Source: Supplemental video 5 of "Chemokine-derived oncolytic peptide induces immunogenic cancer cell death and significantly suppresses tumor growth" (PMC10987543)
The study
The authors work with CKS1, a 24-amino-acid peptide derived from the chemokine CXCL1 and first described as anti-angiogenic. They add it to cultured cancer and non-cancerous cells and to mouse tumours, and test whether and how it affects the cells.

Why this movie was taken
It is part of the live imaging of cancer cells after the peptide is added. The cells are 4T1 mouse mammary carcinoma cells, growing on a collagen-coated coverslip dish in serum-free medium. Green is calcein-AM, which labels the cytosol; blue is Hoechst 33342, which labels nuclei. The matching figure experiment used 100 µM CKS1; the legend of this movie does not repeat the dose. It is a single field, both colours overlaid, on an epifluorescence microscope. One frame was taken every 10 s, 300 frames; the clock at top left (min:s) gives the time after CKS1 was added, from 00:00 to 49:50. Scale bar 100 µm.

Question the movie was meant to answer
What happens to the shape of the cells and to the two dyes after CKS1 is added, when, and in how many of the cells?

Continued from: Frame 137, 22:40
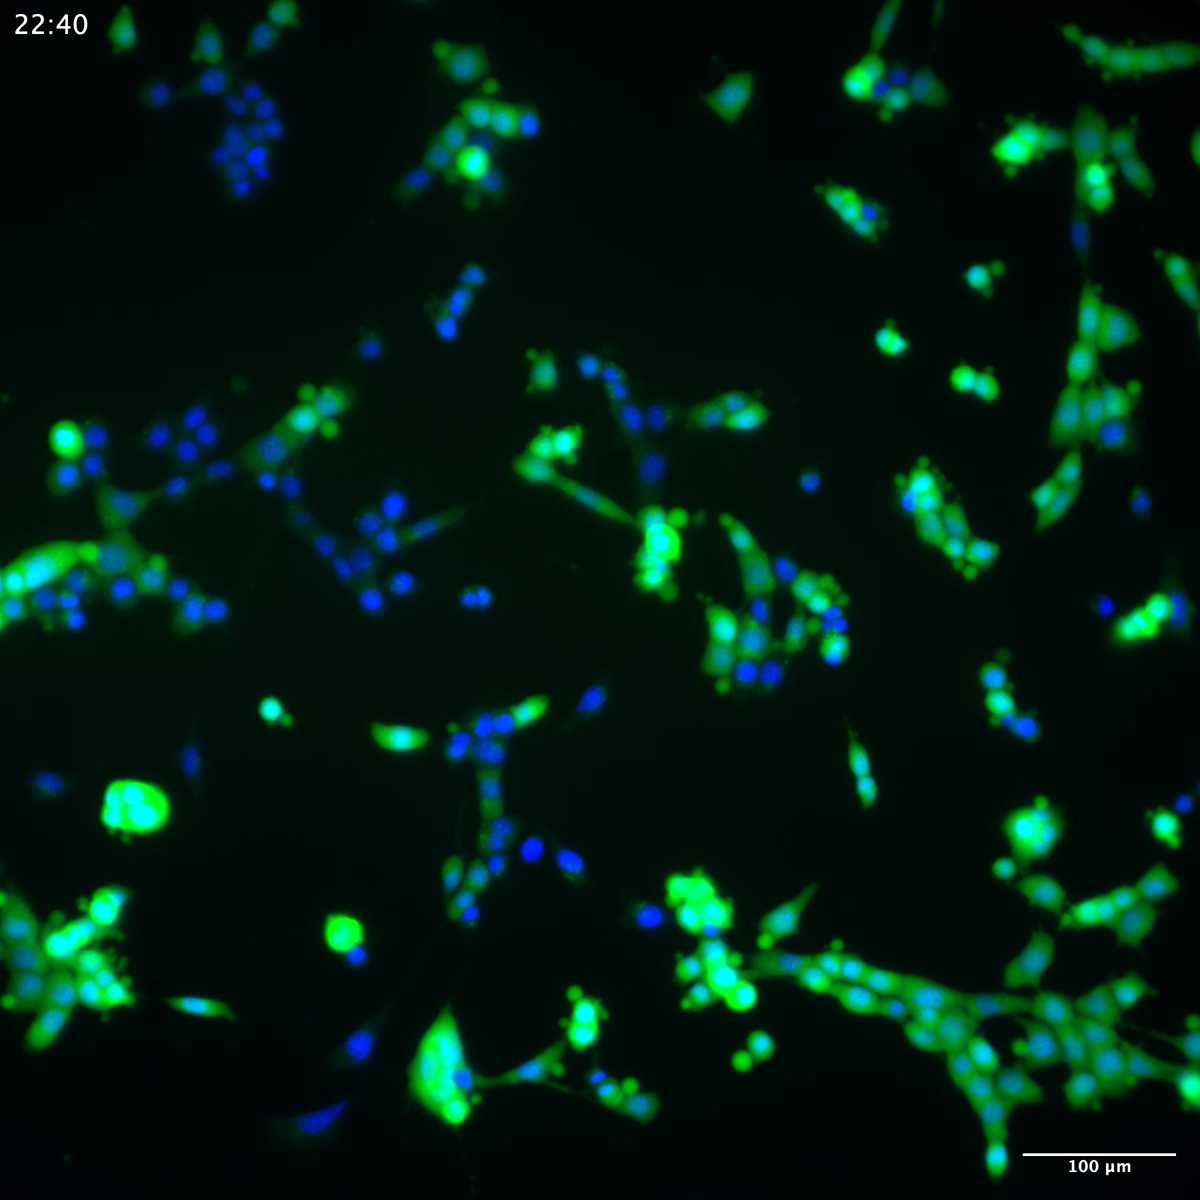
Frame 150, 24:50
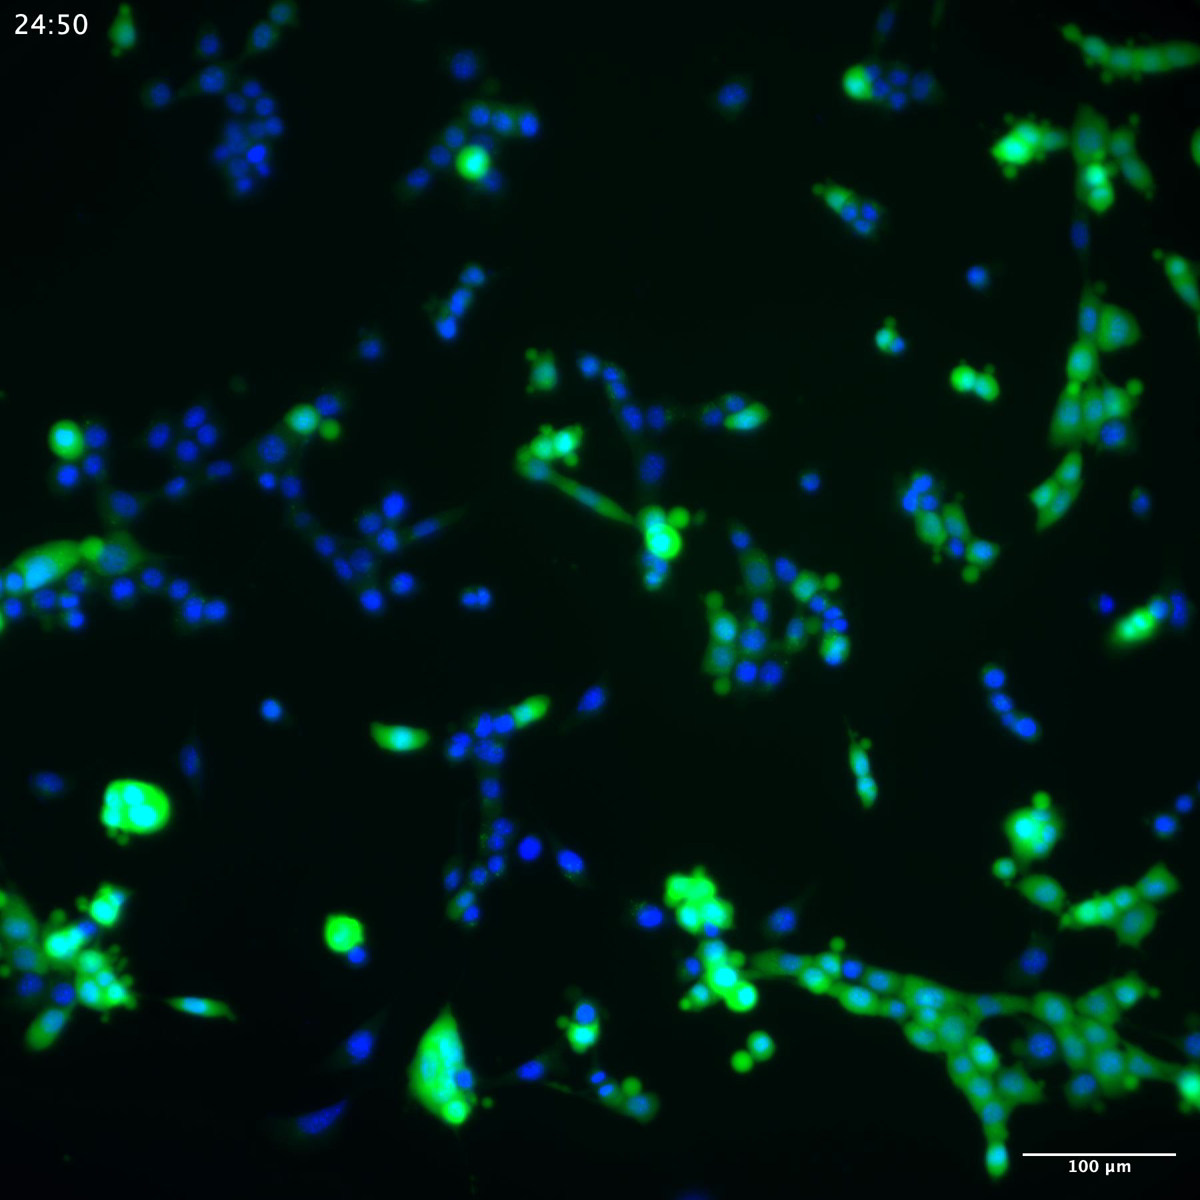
The 4T1 cells are losing membrane integrity faster, with roughly 45 more emptied of calcein in just over two minutes, so bare nuclei now make up about half of the field. In a short chain at right, the middle cell goes from bright at 22:40 to dark by 23:40. Blebs vanish along with the cell bodies on several isolated round cells, which suggests each balloon shares its cytosol with its parent and drains through the same breach.

The lower-right cord is no longer spared: at least three scattered cells there empty, as does a spread cell just above it around 24:30, with no large balloons seen first. Ballooning is therefore common but apparently not required for rupture. Their neighbours stay bright, so each membrane fails individually, perhaps at its own threshold of peptide exposure or osmotic stress.

Emptied cells keep whole nuclei in place, still favouring lytic death. Much of the right-hand chain and several compact clumps remain sealed, many with blebs.

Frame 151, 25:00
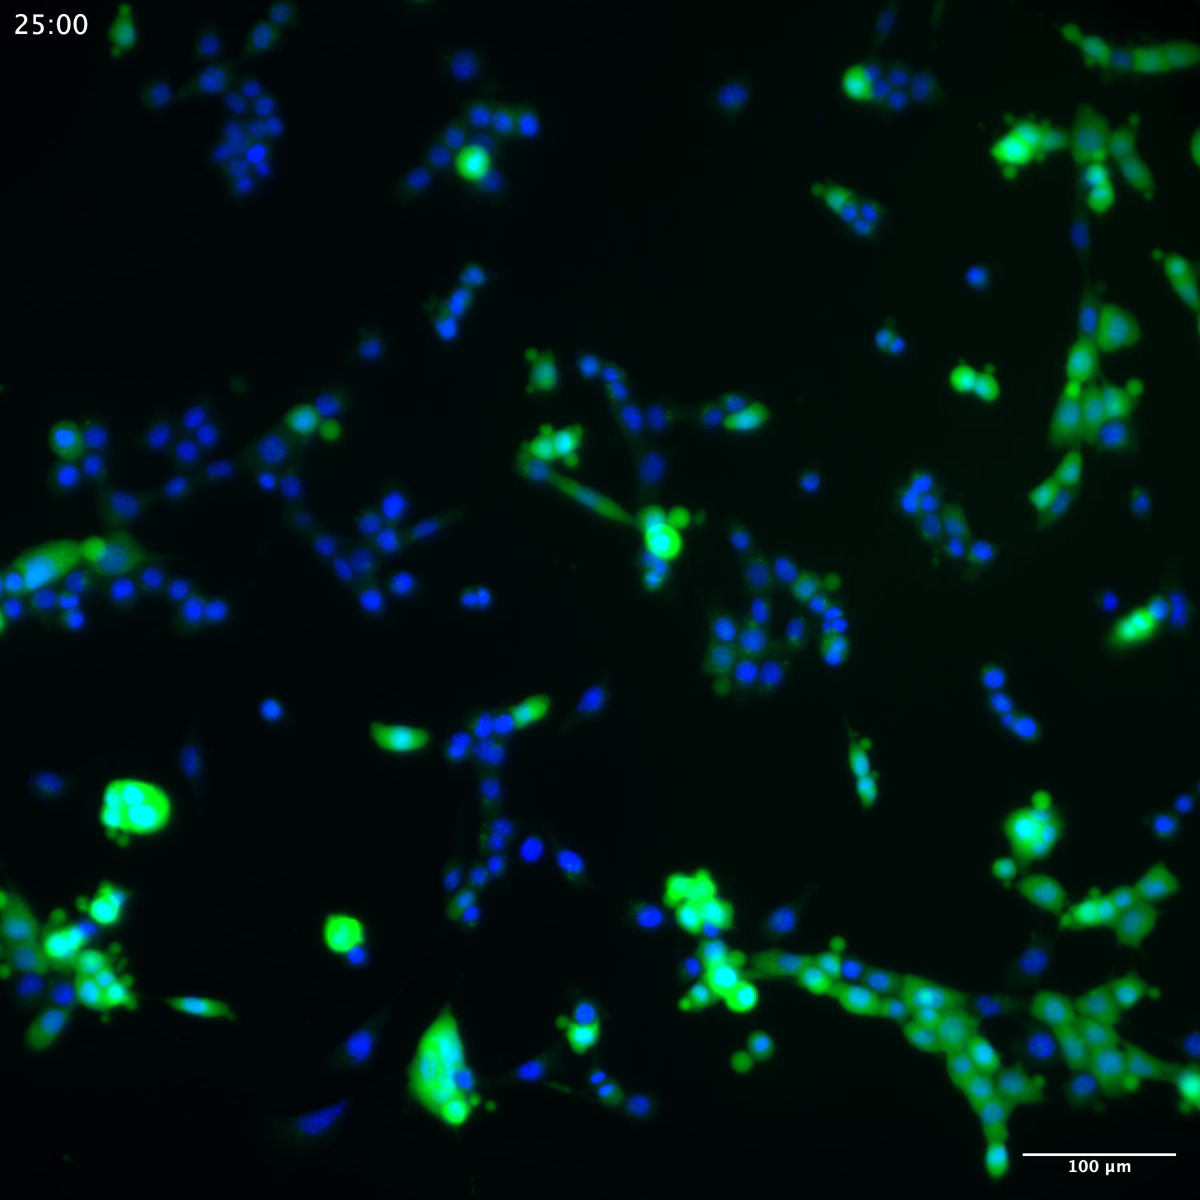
About a dozen 4T1 cells lose most of their calcein between these two frames, but probably not in 10 seconds. Loose cells jump three to four times their usual step and losses run at more than three times the rate just before and after, so the recording probably paused here and perhaps half a minute passed. The burst then fits the steady rate of individual failures rather than a sudden collective one.

Three cells in a small clump left of the right-hand chain are dimmed, and their blebs have faded with them, supporting cytosol shared between balloon and parent. A rounded cell of a pair just above has dimmed along with its bleb, as has the bright round cell near the left edge. Residual calcein in several suggests drainage is still finishing.

In the spindle trio below the right-hand chain one cell dims while two touching neighbours stay bright. A cell in the lower-right cord and one in the top-right chain likewise empty alone, so free dye exchange between neighbours looks unlikely there.

The medium's haze drops by almost half over the left of the field and much less over the right, so moving medium probably carries released calcein away unevenly. Nuclei stay whole and in place, still suiting plasma-membrane rupture.

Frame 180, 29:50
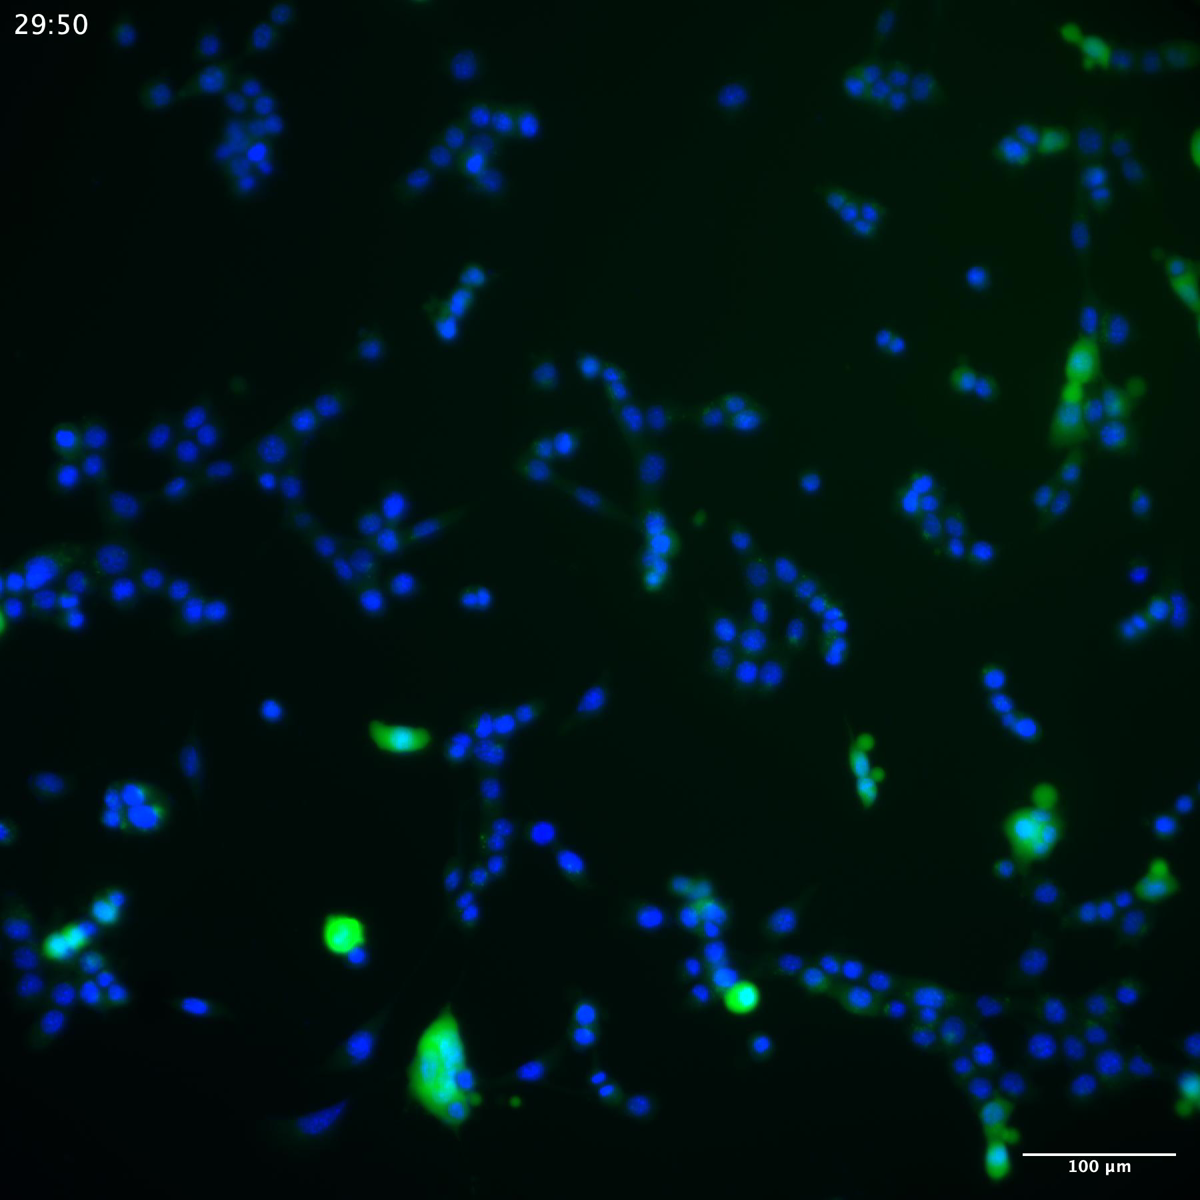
The 4T1 population passes its tipping point here, with bare nuclei rising from just over half the field to roughly 90% in about five minutes. The lower-right cord, long the most resistant region, fails progressively rather than all at once: about two-fifths of its cells have emptied by 26:40, over half by 27:20 and nearly all by 29:20, apart from its lower tip. Its cells stay spread and form few balloons, which supports rupture without obvious swelling. The large rounded clump at left fails in two steps: two blebbed cells on one side empty by about 26:10, while the body around the other two nuclei stays bright and drains near 28:00. Touching cells can therefore differ by two minutes, which argues against free coupling between them.

The medium clears until about 26:00, then brightens again, most strongly at right where many cells are failing, which fits released calcein rather than bleaching. The survivors include the large lower-central clump, a smooth crescent-shaped cell and a few round cells, so some membranes probably resist or repair better. Others look close to failing. On a right-hand clump a balloon reaches about 16 µm, and by 29:50 it is losing dye faster than the body it sits on, so the thin balloon wall may be where the membrane breaks. The cord's lower tip forms new blebs. Small calcein-filled spheres persist beside the large lower-central clump, so some blebs probably seal off.

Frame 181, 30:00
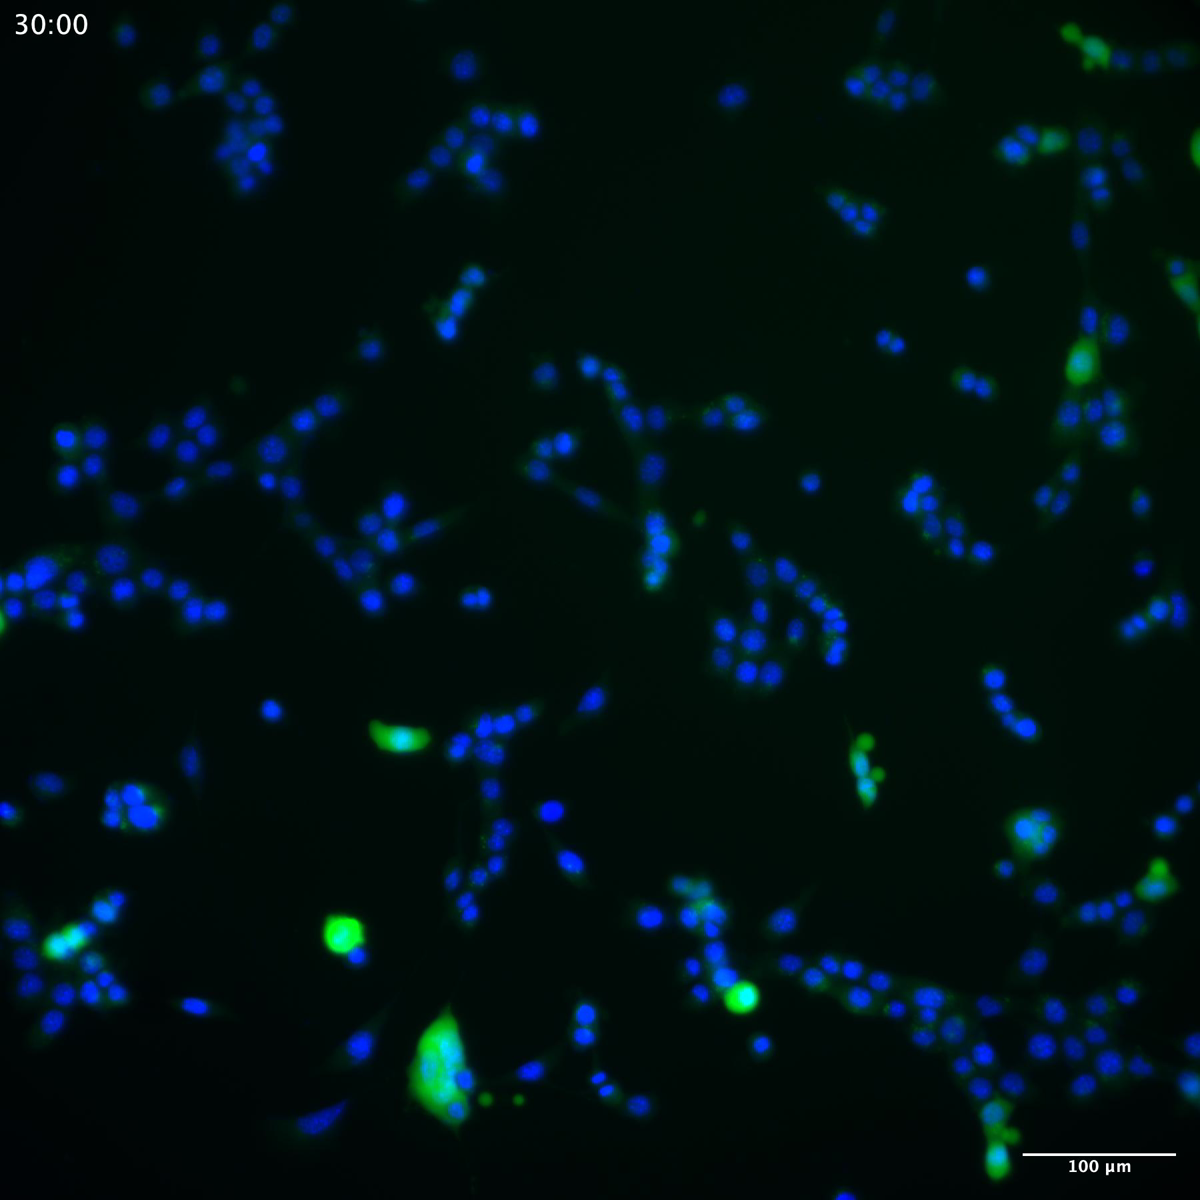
The remaining sealed 4T1 cells keep rupturing, with roughly half a dozen losing most of their calcein between these two frames. As at 25:00, loose nuclei jump about three to four times their usual step, so more than 10 seconds has probably passed. In the right-hand chain, the lower bright cells and their balloons have emptied, while the cell just above still holds dye. The ballooned clump below that chain also drains. Its balloon, about 16 µm across and already fading at 29:50, is gone while the clump body still keeps about half its signal, which suggests that the breach lies in the balloon and that the body empties through it. One cell of a nearby pair empties without a large bleb.

The haze in the medium around the right-hand chain is thinner, which fits a plume of released calcein dispersing during the pause, though less glow from dimmed cells could contribute.

Two ballooned cells right of centre stay filled and unchanged, so a large bleb does not mean immediate rupture. The big lower-central clump, the crescent cell and a few round cells also remain sealed. Several bare nuclei shift by up to about 11 µm, probably loose corpses carried by flow.

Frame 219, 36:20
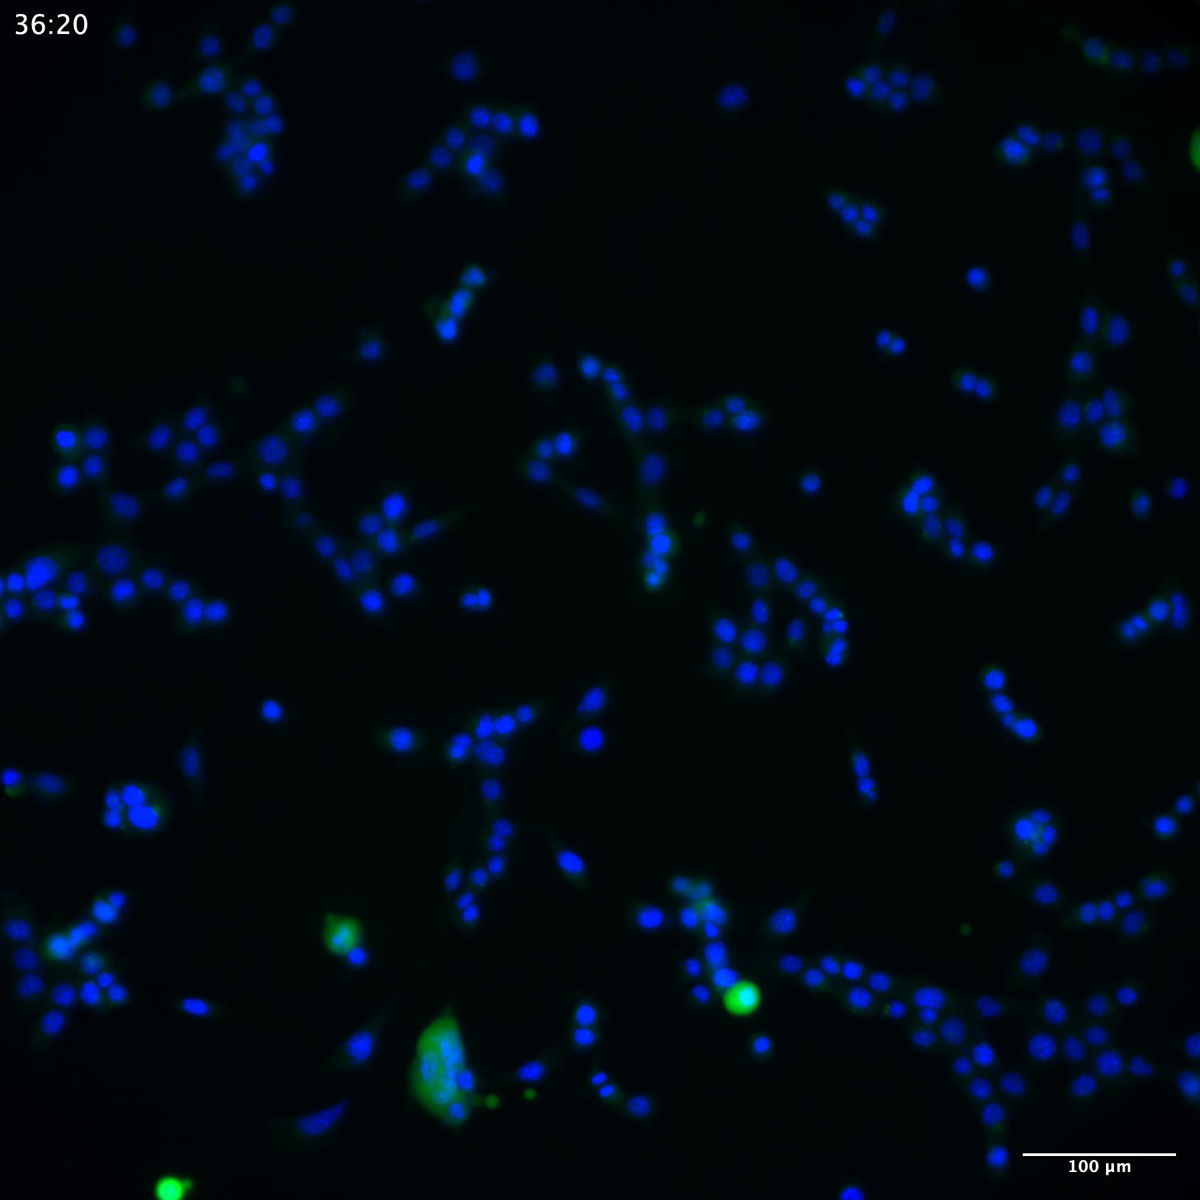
Nearly all the holdouts have now ruptured, leaving about 98% of the 4T1 cells without most of their calcein. The two ballooned cells right of centre still hold dye at 31:00 but are empty by 32:10, and their balloons vanish with them. The cord's lower tip empties between about 32:30 and 34:10, and the top-right cell after 35:00. Most of the survivors I suggested might resist or repair better were therefore only delayed.

Leak rates differ. The crescent cell, without blebbing, loses most of its dye within about a minute after 31:40, and the bright round cell at lower left loses half of its own between 35:40 and 36:20. The large lower-central clump instead dims by about 40% over the whole interval with no sudden drop. Cells that stayed sealed lost only about a fifth in some nineteen minutes, so bleaching alone is too slow and the clump is probably leaking. A round cell at the base of the short chain where the lower-right cord begins stays bright.

The medium darkens as released calcein presumably disperses and fewer cells supply it. Nuclei remain whole, while small dye-filled spheres outlast emptied cells, fitting sealed blebs. A bright cell at the lower-left edge drifted in and is not a recovery.

